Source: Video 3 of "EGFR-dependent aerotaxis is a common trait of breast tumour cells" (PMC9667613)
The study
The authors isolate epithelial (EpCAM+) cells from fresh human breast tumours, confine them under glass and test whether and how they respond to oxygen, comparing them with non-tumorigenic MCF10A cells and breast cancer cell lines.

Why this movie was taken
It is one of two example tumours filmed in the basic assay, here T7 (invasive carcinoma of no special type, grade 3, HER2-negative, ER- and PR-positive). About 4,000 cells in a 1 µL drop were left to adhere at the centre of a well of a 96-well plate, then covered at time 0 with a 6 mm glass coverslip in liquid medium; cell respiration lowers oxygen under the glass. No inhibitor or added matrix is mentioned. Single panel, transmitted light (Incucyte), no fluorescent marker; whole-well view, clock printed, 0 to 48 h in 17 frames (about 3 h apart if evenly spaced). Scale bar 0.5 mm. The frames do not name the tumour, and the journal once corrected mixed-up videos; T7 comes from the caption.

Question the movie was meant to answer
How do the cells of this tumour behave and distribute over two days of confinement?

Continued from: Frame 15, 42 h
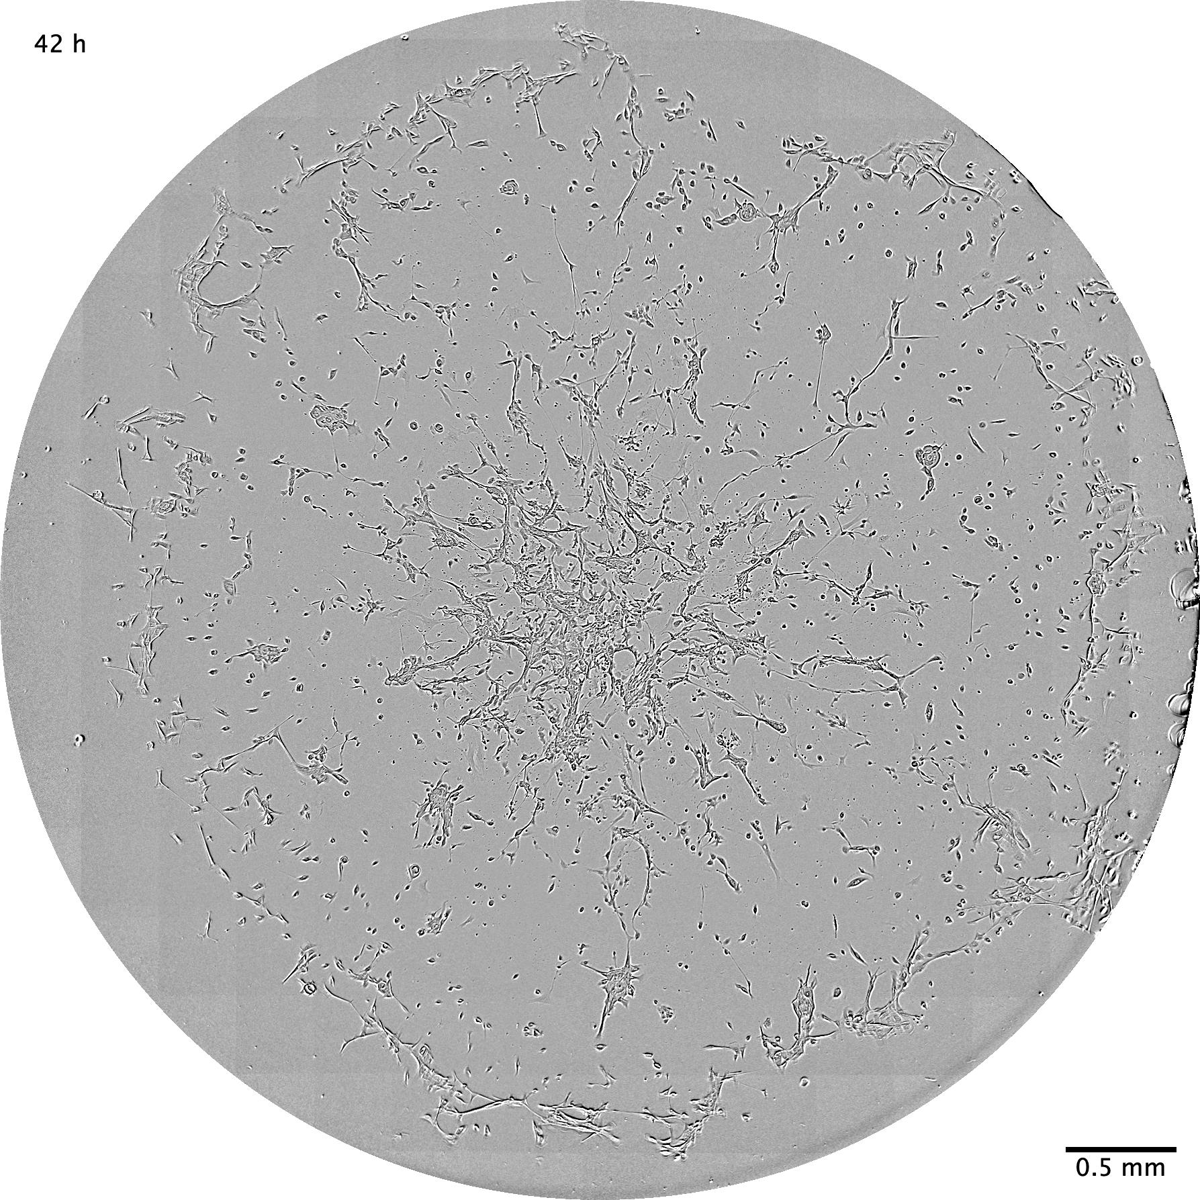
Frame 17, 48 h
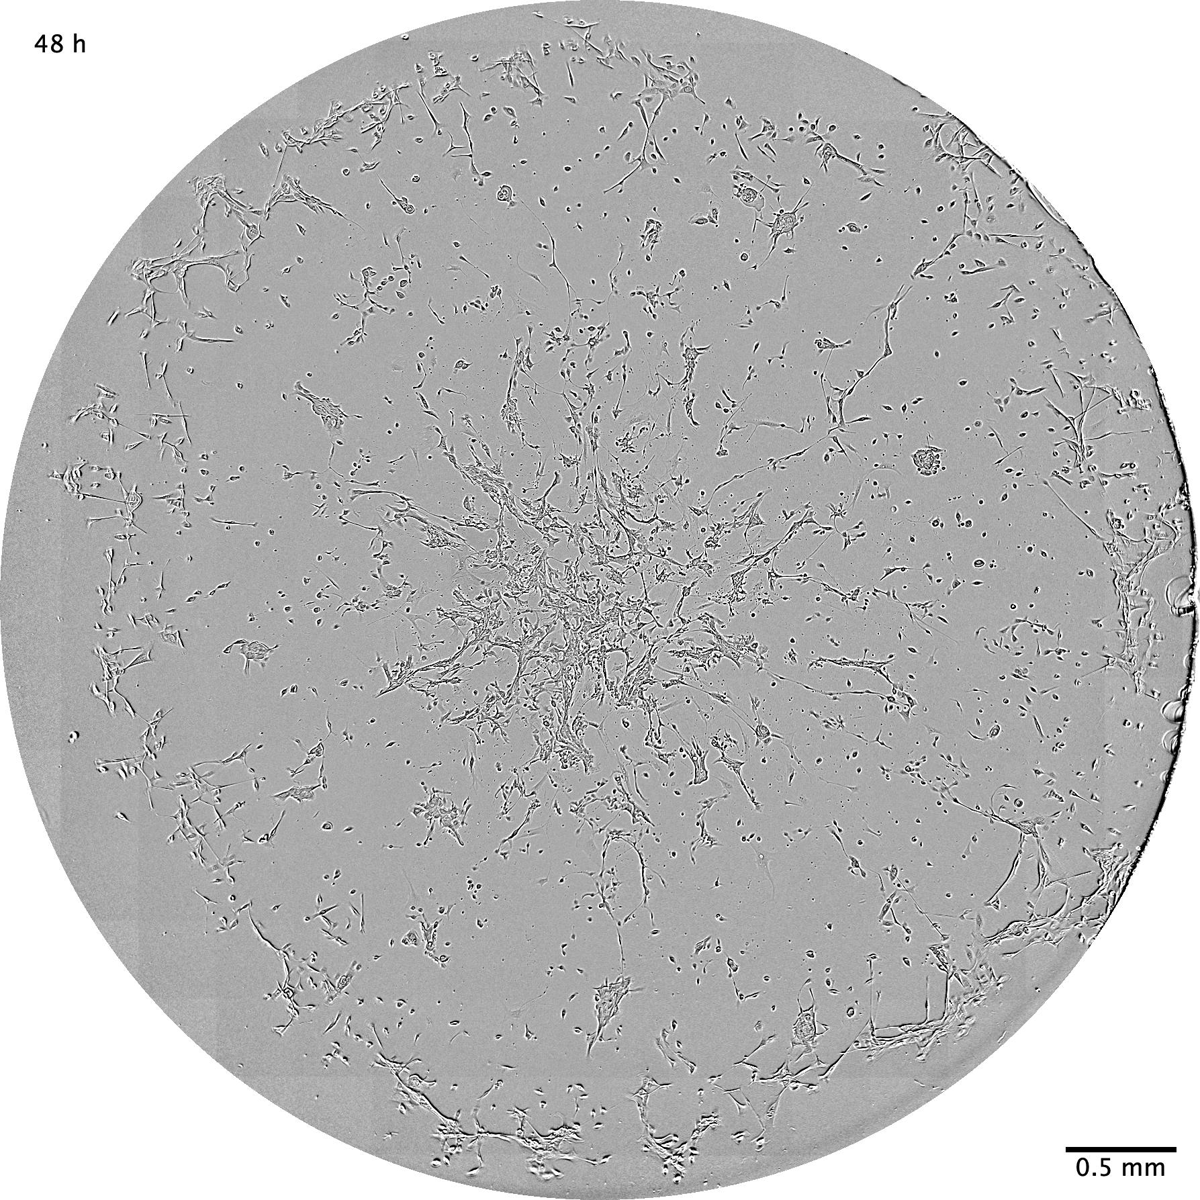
The carcinoma cells are still migrating outward at 48 h, but at less than half their earlier pace, now as a loose, mostly broken annulus near the rim around a persistent porous core. Allowing for the small field shift, most fronts gain roughly 50 to 140 µm in 6 h, against about 200 in the previous 6 h, and the population spans about 4.9 to 5.2 mm. Fronts slow even on the side where the hidden coverslip edge is probably still about 0.7 mm away, so contact with the rim cannot be the whole cause. A thin, broken front may consume too little oxygen to keep its gradient steep; saturation of the cue nearer the rim or depleted nutrients could also contribute.

The rim-facing band now lies mostly 0.1 to 0.4 mm from the rim, further weakening the idea of a fixed stopping distance. The patch at the rim flattens along it, and a second group has reached the rim's upper flank. Behind the first, a follower cluster links to the front through long strands, again suggesting that contacts re-form.

The chain I took as evidence of a later wave has not advanced, and its links to the core have thinned, so that wave is limited at best. Sustained radial spread fits migration guided by self-generated oxygen gradients, but without oxygen measurements or a control here, free space and contact-driven dispersal remain possible.

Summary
Breast carcinoma cells sealed under glass consume oxygen faster than diffusion from the rim can replace it, so the crowded centre should become hypoxic; in MCF10A cells in this kind of assay it fell below 1% (PMC6208388). Cells crawl outward on actin and integrins while junctions link neighbours; oxygen was not measured here.

From 0 to 6 h, a ragged island about 1.6 mm across expanded and gathered a cohesive peripheral band. By 9 h the band was a nearly closed ring, about 2.2 mm across, tethered to a dense core by radial strands. By 12 h it broke at one place while thin chains bridged small openings elsewhere; by 15 h it fragmented further, yet the pieces kept moving outward. By 21 h, arcs, clusters, chains and single cells were travelling together. From about 33 h, more groups re-linked as others split. By 48 h, a broken annulus about 5 mm across lay near the rim, around a porous core and scattered stragglers. The front sped up from about 23 µm/h at first to 33, then 45 between 15 and 33 h, held near 36 until 42 h, and dropped to about 14 in the last 6 h.

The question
The cells migrate outward over two days, first as a cohesive ring and later as a broken annulus of groups and single cells, leaving a persistent core and scattered stragglers. The movie answers this descriptive question clearly: 0 h shows the compact island, 9 h the ring, 21 h its fragmentation, 33 h the wide, broken front and 48 h the final annulus.

It answers only partly why they move. A front denser than the zone behind it, advancing even in pieces, fits guidance by a self-generated oxygen gradient. In MCF10A cells, confinement made edge cells more directional than uncovered ones, and blocking division did not prevent it (PMC6208388). For this tumour, free space, contact repulsion and other depleted or secreted molecules remain possible without oxygen measurements or its own uncovered control.

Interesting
First, the ring breaks from 12 h without recoiling or stopping, and groups also link (by 12 h, and again at 33 to 48 h). Cells may switch reversibly between collective and individual migration. In the companion movies, non-tumorigenic MCF10A cells also break into groups by about 24 to 32 h, whereas tumour T5 keeps a largely continuous front, so breakage is neither specific to tumour cells nor needed for spread; partial epithelial-mesenchymal transition is only one possible cause. Breakage and contact are clear; new junctions are only probable. Live E-cadherin imaging and junction blockade would test this.

Second, a core persists throughout, as in both companion movies, and the chain that extended from it by 42 h had not advanced by 48 h. Core cells may be less motile, energy-limited, lacking a usable gradient, or a different subclone. Persistence is certain, its cause unknown. Viability and hypoxia reporters, sequencing, and replating core and front cells separately would distinguish these.

Third, the front slows everywhere after 42 h, including where the coverslip edge is probably still distant, while some inner clusters stop and become compact and isolated cells stay behind. A sparse front may no longer maintain a steep gradient; nutrients may run low, or cells left behind may have lost traction or be dying. The slowing is clear, its cause unknown. Oxygen imaging with single-cell tracking and death reporters, then medium exchange or an imposed gradient, would test this.

